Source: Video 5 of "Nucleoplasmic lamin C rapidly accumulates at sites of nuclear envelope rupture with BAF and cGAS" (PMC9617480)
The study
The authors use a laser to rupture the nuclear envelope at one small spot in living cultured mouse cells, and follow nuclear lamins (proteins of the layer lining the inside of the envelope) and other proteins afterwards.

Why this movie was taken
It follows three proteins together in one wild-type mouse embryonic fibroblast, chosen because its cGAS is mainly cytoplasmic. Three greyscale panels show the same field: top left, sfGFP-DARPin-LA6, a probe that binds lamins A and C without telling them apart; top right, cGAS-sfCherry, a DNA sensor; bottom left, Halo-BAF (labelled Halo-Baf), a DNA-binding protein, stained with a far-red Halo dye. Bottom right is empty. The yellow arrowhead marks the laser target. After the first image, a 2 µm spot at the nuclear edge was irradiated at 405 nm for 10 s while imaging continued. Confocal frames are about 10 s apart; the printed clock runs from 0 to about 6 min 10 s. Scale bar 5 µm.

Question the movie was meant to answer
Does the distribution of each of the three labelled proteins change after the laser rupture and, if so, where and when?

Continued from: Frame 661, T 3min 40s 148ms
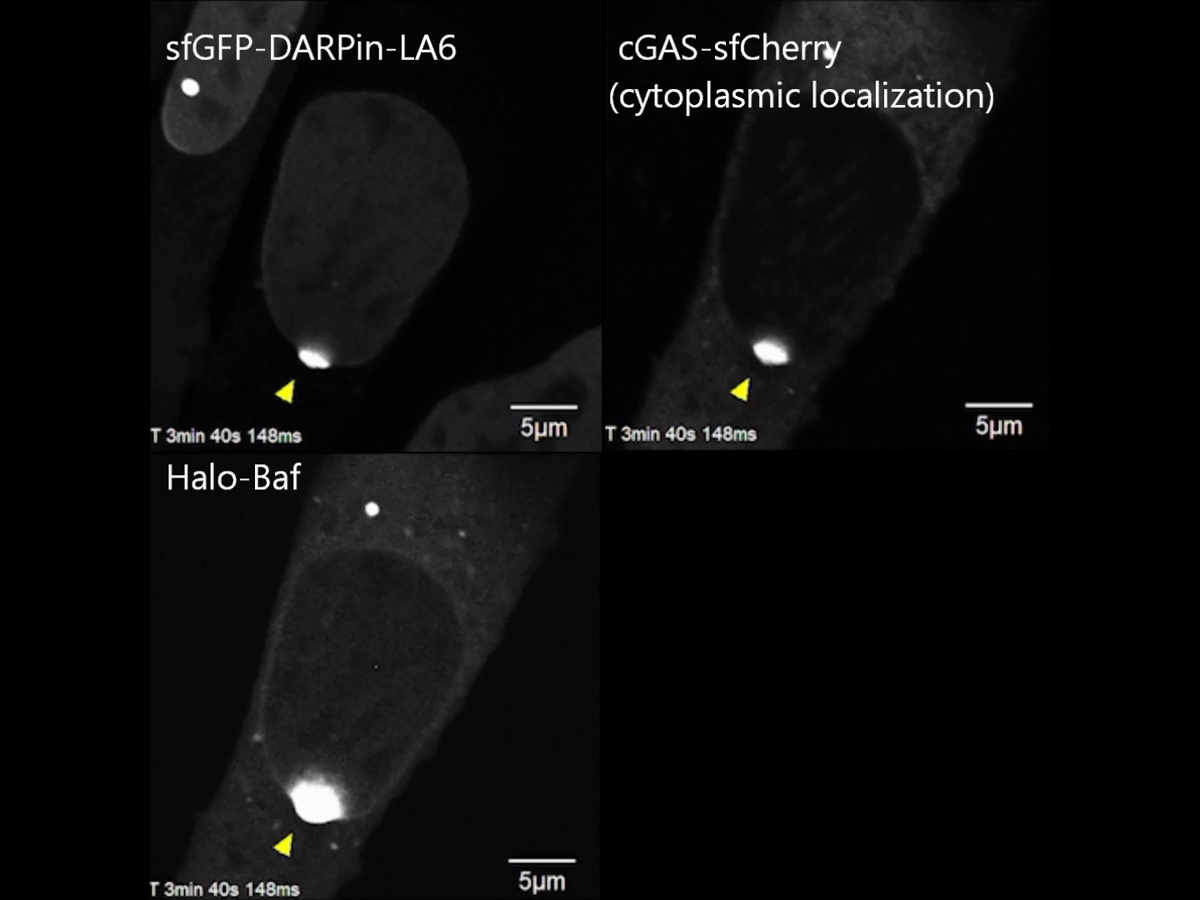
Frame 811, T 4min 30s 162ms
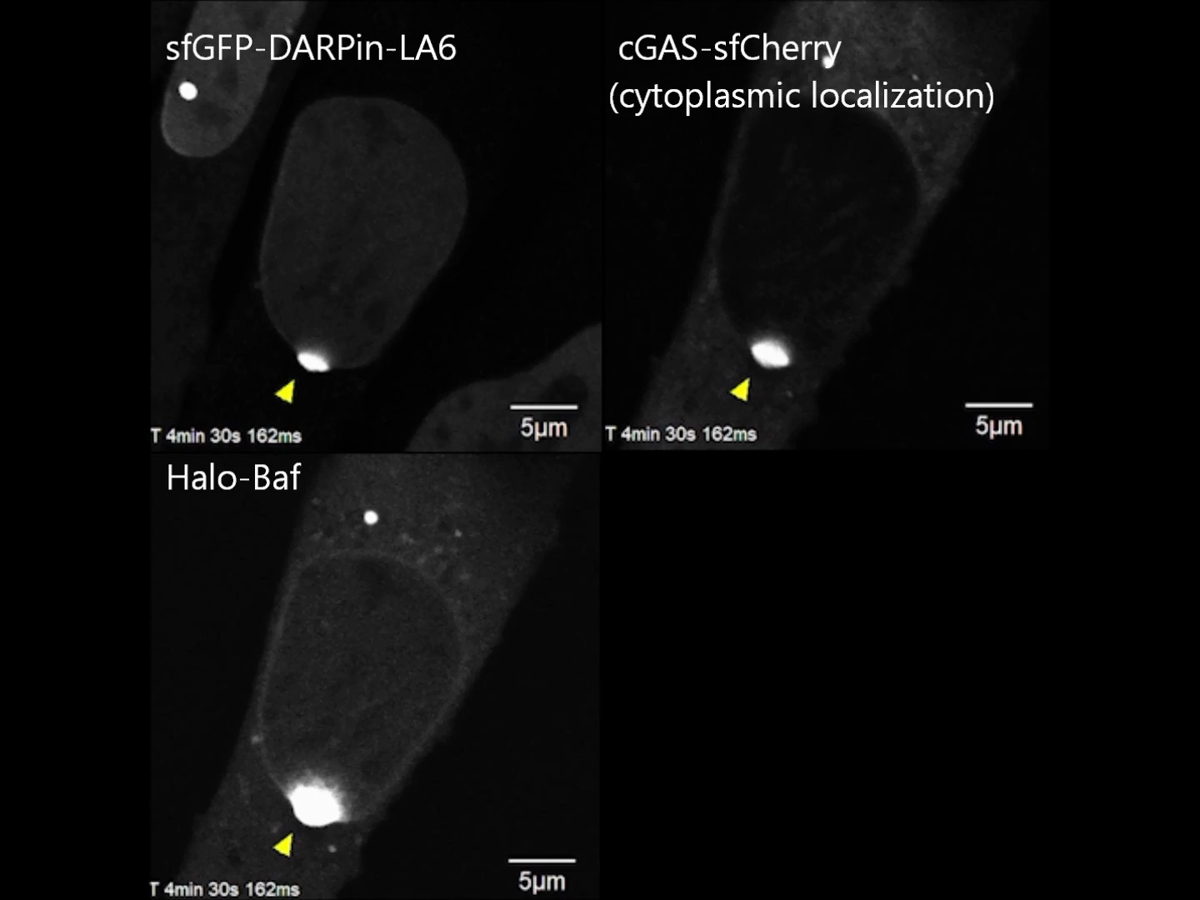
BAF goes on filling the nucleus while all three proteins stay anchored at the rupture site. Nucleoplasmic BAF climbs again over these 50 s, now with little difference between the near and far ends, as cytoplasmic BAF falls slightly. The two compartments therefore approach each other partly by a real nuclear gain, not only by cytoplasmic bleaching. BAF may be released from the plaque or still be entering from the cytoplasm; these images cannot separate the two.

A thin BAF rim around the nucleus is now easier to see. The rim holds its brightness while the cytoplasm outside it dims, which fits BAF kept on the envelope by partners such as LEM-domain proteins, perhaps topped up from the spreading pool.

At the break, the lamin A/C plaque is essentially unchanged. cGAS adds about another fifth in area and keeps a faint fringe on its nuclear side, so it is still loading or spreading into nearby chromatin. BAF's mass grows less. None of the plaques disperses or travels along the envelope. cGAS stays low in the rest of the nucleus, but local capture could explain that without resealing.

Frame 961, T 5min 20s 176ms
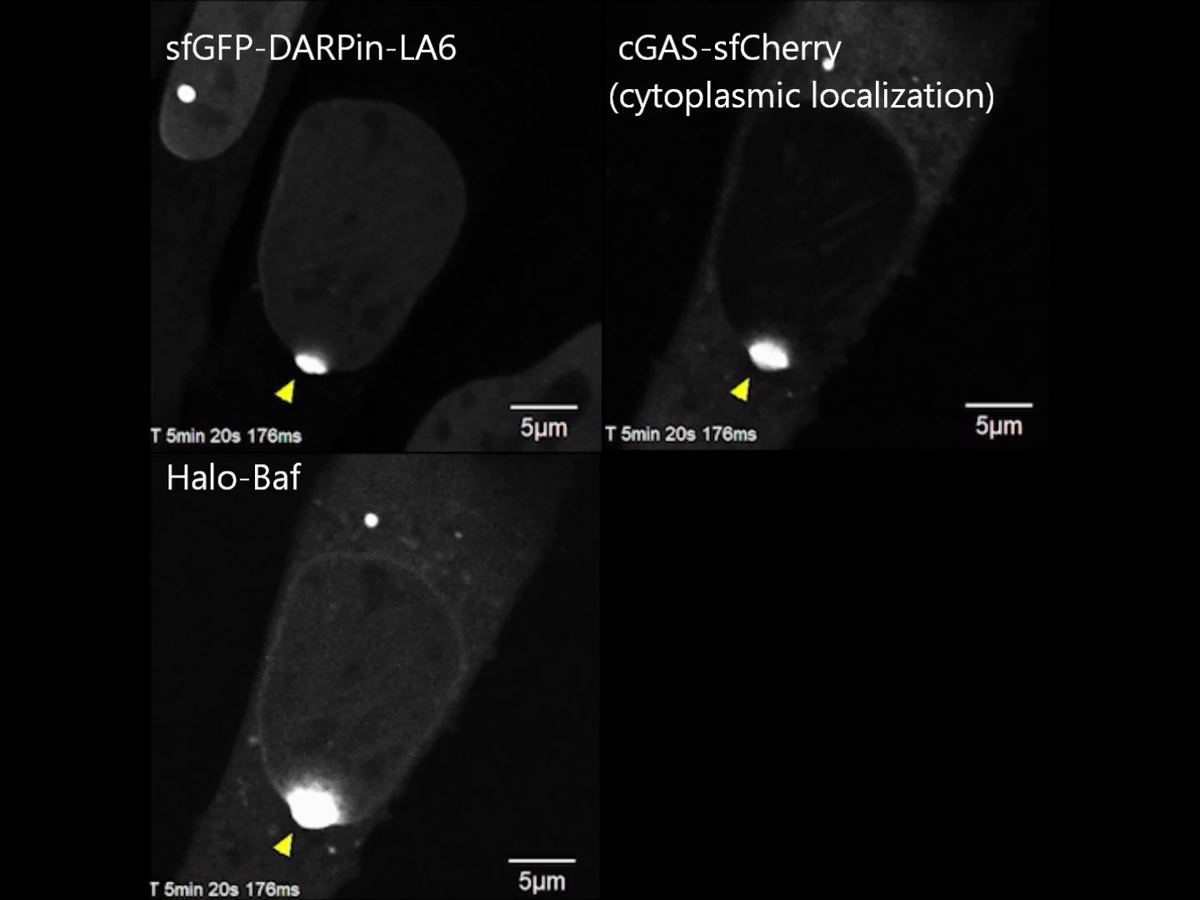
CGAS is still slowly building its plaque, while lamins A/C have settled. Over these 50 s the cGAS plaque gains roughly 15% in area, slightly longer and thicker, whereas the lamin probe's plaque is nearly unchanged and BAF's mass grows only marginally. Binding and loss look close to balanced for lamins A/C, less so for cGAS; saturation could hide exchange or growth within the BAF and cGAS cores.

BAF continues to rise through the nucleoplasm and now nearly matches the thinning cytoplasmic pool. cGAS does not share this rise, so the envelope has not simply become open to everything; cGAS may be held at the break, or too large or too tightly bound to follow.

Fine streaks of cGAS cross the nucleus away from the break. They were present as more diffuse patches from the start and stand out now mainly because the nuclear background around them has dimmed, so they are not leakage. They are probably cytoplasm in grooves of the nuclear surface. Similar lines in BAF have strengthened along with nuclear BAF, perhaps marking folds of the envelope. Whether the membrane has resealed remains unresolved.

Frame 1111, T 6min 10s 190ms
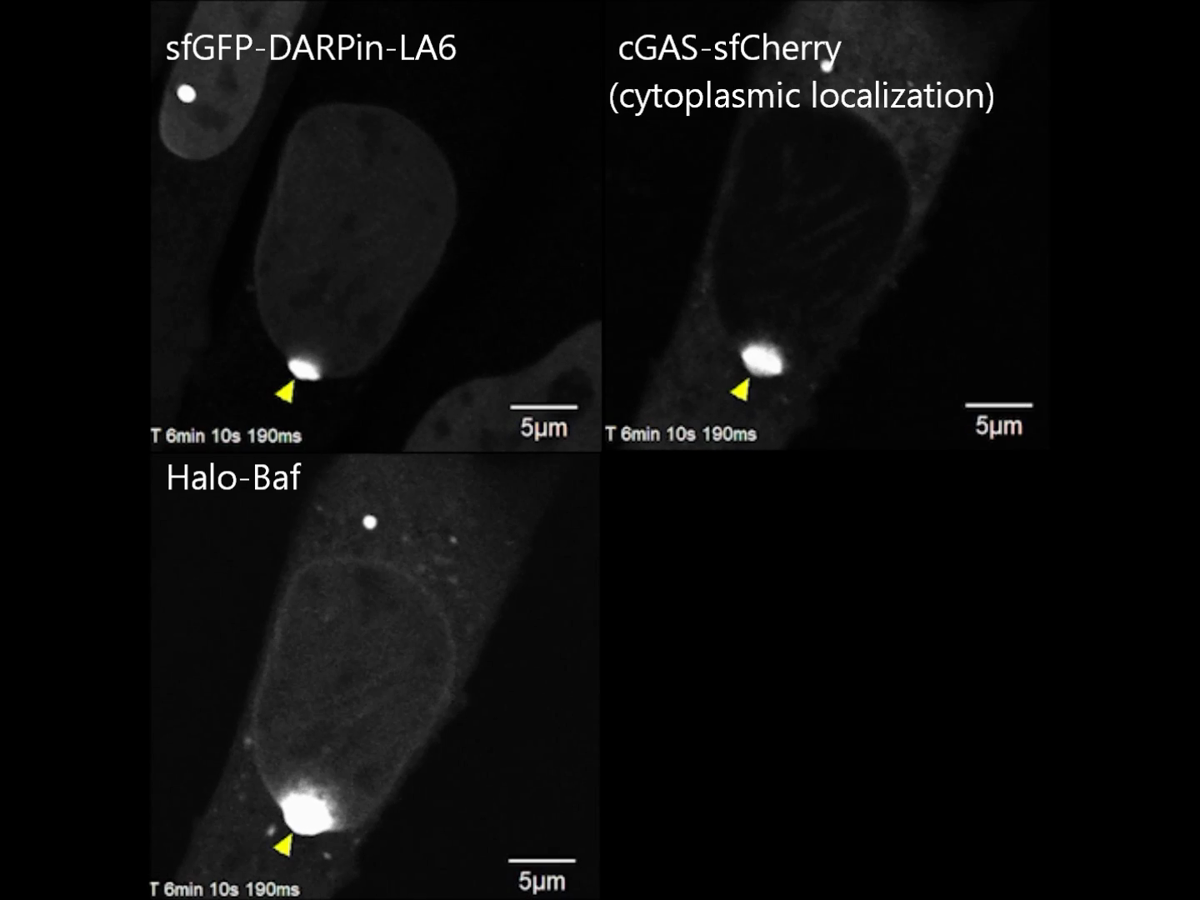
All three proteins remain at the break to the end of the movie, and cGAS is still accumulating. Its plaque gains about another tenth in area, while BAF's and the lamin probe's plaques are almost steady. The whole nucleus shifts about half a micrometre toward its broken end while the neighbouring nucleus stays put, so this is not stage drift. All three plaques move with it, showing that they are anchored to the nucleus. The cell margin alongside draws inward, so cell contraction or shape change may be pushing the nucleus.

BAF has nearly doubled in the nucleoplasm since about 2 min and now equals or slightly exceeds the dimmed cytoplasmic signal. cGAS shows no such rise, and its streaks persist without spreading.

All three proteins therefore redistribute to the rupture: BAF from about 20–30 s, lamins A/C from 40–50 s and cGAS from 50 s to 1 min. Lamins A/C do most of their growth by about 3 min, BAF slows gradually, and cGAS gains about half its final area after 3 min. BAF's early arrival fits a role in recruiting the others, but order alone does not prove it. The probe cannot separate lamin A from C, and membrane resealing remains untested.

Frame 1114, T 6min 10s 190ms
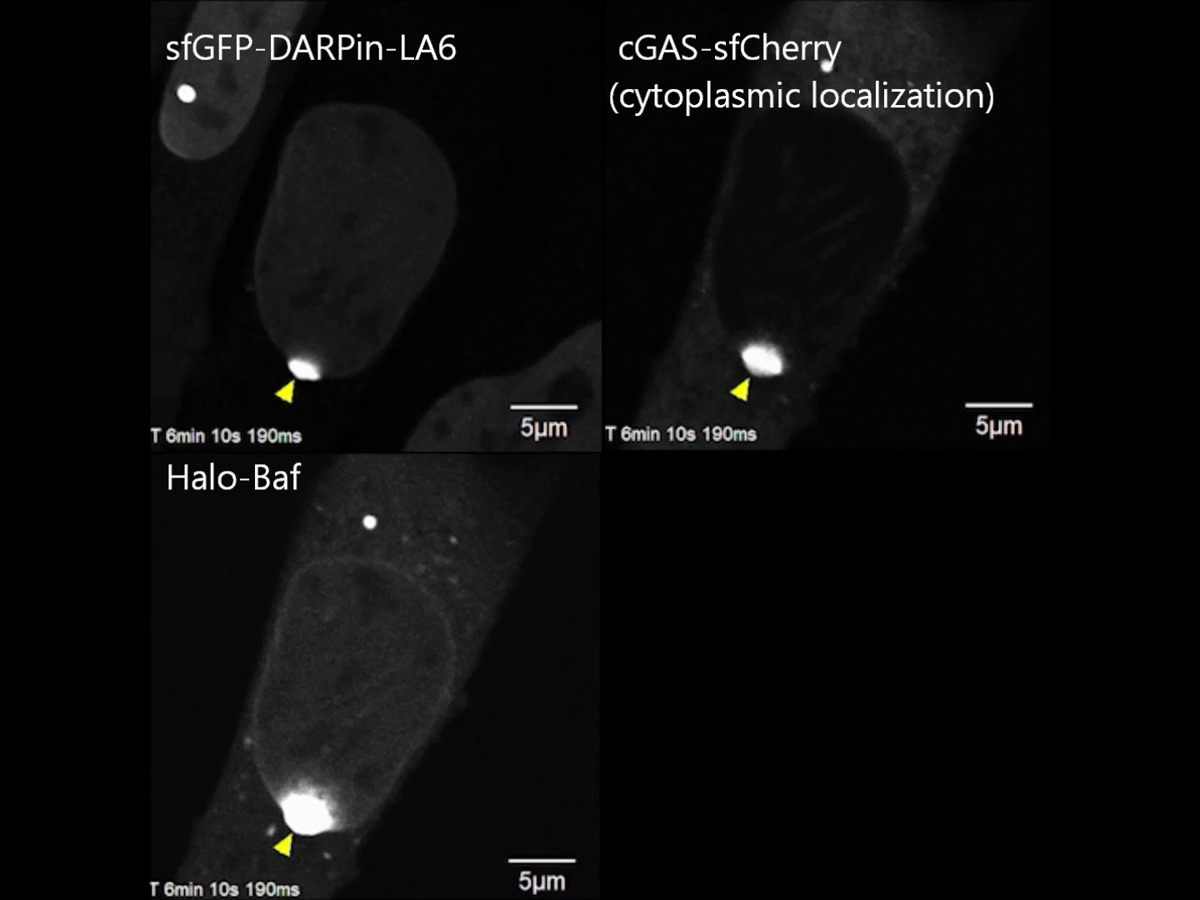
The ruptured nucleus is in the same state as before, and no biological time has passed: the clock still reads 6 min 10 s, and BAF, cGAS and lamins A/C keep the same plaques, haze and surrounding specks. This is the last image held on screen, so the lack of change is not further evidence that the plaques are stable or that their proteins have stopped exchanging.

The movie therefore ends with all three proteins still concentrated at the break and BAF also raised through the nucleoplasm. It does not show whether they later leave as the envelope recovers, or where the cGAS plaque would stop growing. These markers show proteins accumulating; resealing would need a separate test, such as whether the nucleus again retains a freely diffusing nuclear reporter.

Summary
The nuclear envelope separates chromatin from cytoplasmic DNA-binding proteins, with lamins lining its inner face. At 0 s this fibroblast's envelope appeared intact, with cGAS and BAF mainly cytoplasmic and the lamin A/C probe throughout the nucleus. At 10 s the laser had darkened the target in all three panels, probably by bleaching. A BAF focus appeared at 20 s and strengthened from 30 s, consistent with capture on exposed chromatin. Lamin probe signal joined it at about 40–50 s, and cGAS at 50 s to 1 min. Growth then diverged: lamins A/C neared a plateau by about 3 min, BAF slowed gradually, and cGAS kept growing to the end, its bright area more than tripling after 2 min. From about 2 min 40 s BAF also rose through the nucleoplasm, first near the break and then at the far end, nearly doubling by 6 min 10 s; cGAS did not. Known BAF binding to DNA, lamin A/C and LEM-domain proteins suggests that it organises repair here, but the movie tests neither that role nor resealing.

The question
Yes. In this cell all three proteins accumulate at the laser-hit nuclear edge. BAF appears tentatively at 20 s and convincingly from 30 s, lamin A/C signal faintly at 40 s and clearly at 50 s, and cGAS faintly at 50 s and clearly by 1 min. The 0 s frame shows no such accumulation there, and the 2 min 40 s, 4 min 30 s and 6 min 10 s frames show all three retained. BAF alone also redistributes into the rest of the nucleus, from about 2 min 40 s. The answer is clear for where, and good to about 10–20 s for when; bleaching and unequal sensitivity make the exact order, especially lamins before cGAS, less certain. The probe cannot show which lamin, A or C, responds. One cell, with no unirradiated or BAF-deficient comparison, cannot establish generality or cause.

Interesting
1. BAF spreads from the break in two stages: a haze on the nuclear side, then a slow rise across the nucleus, taking about a minute to reach the far end. Release from the plaque is one explanation, and a similar course is described in human fibroblasts (PMC8909658); continued entry through an open gap is another. The rise is fairly certain, its source less so. Photoconverting BAF in the plaque or cytoplasm, beside a freely diffusing reporter, would separate these.

2. The ruptured nucleus shortens by roughly 4–5% in this optical section, mostly between 20 s and 4 min 30 s. Leakage could have lowered its volume or tension, but rotation, focus drift or cell contraction could look the same, so confidence is low. Three-dimensional volume measurements with a freely diffusing nuclear reporter and sham-irradiated cells would separate these.

3. cGAS starts last but keeps growing long after lamins A/C level off. It may assemble cooperatively or reach deeper chromatin while the lamins run out of sites or mobile supply. The difference is clear, though saturation blurs amounts. In the companion cell with nuclear cGAS (Video 6) BAF and the lamin probe form plaques but cGAS does not, so the cytoplasmic pool may be the source here. Unsaturated imaging and FRAP of each plaque would test it.

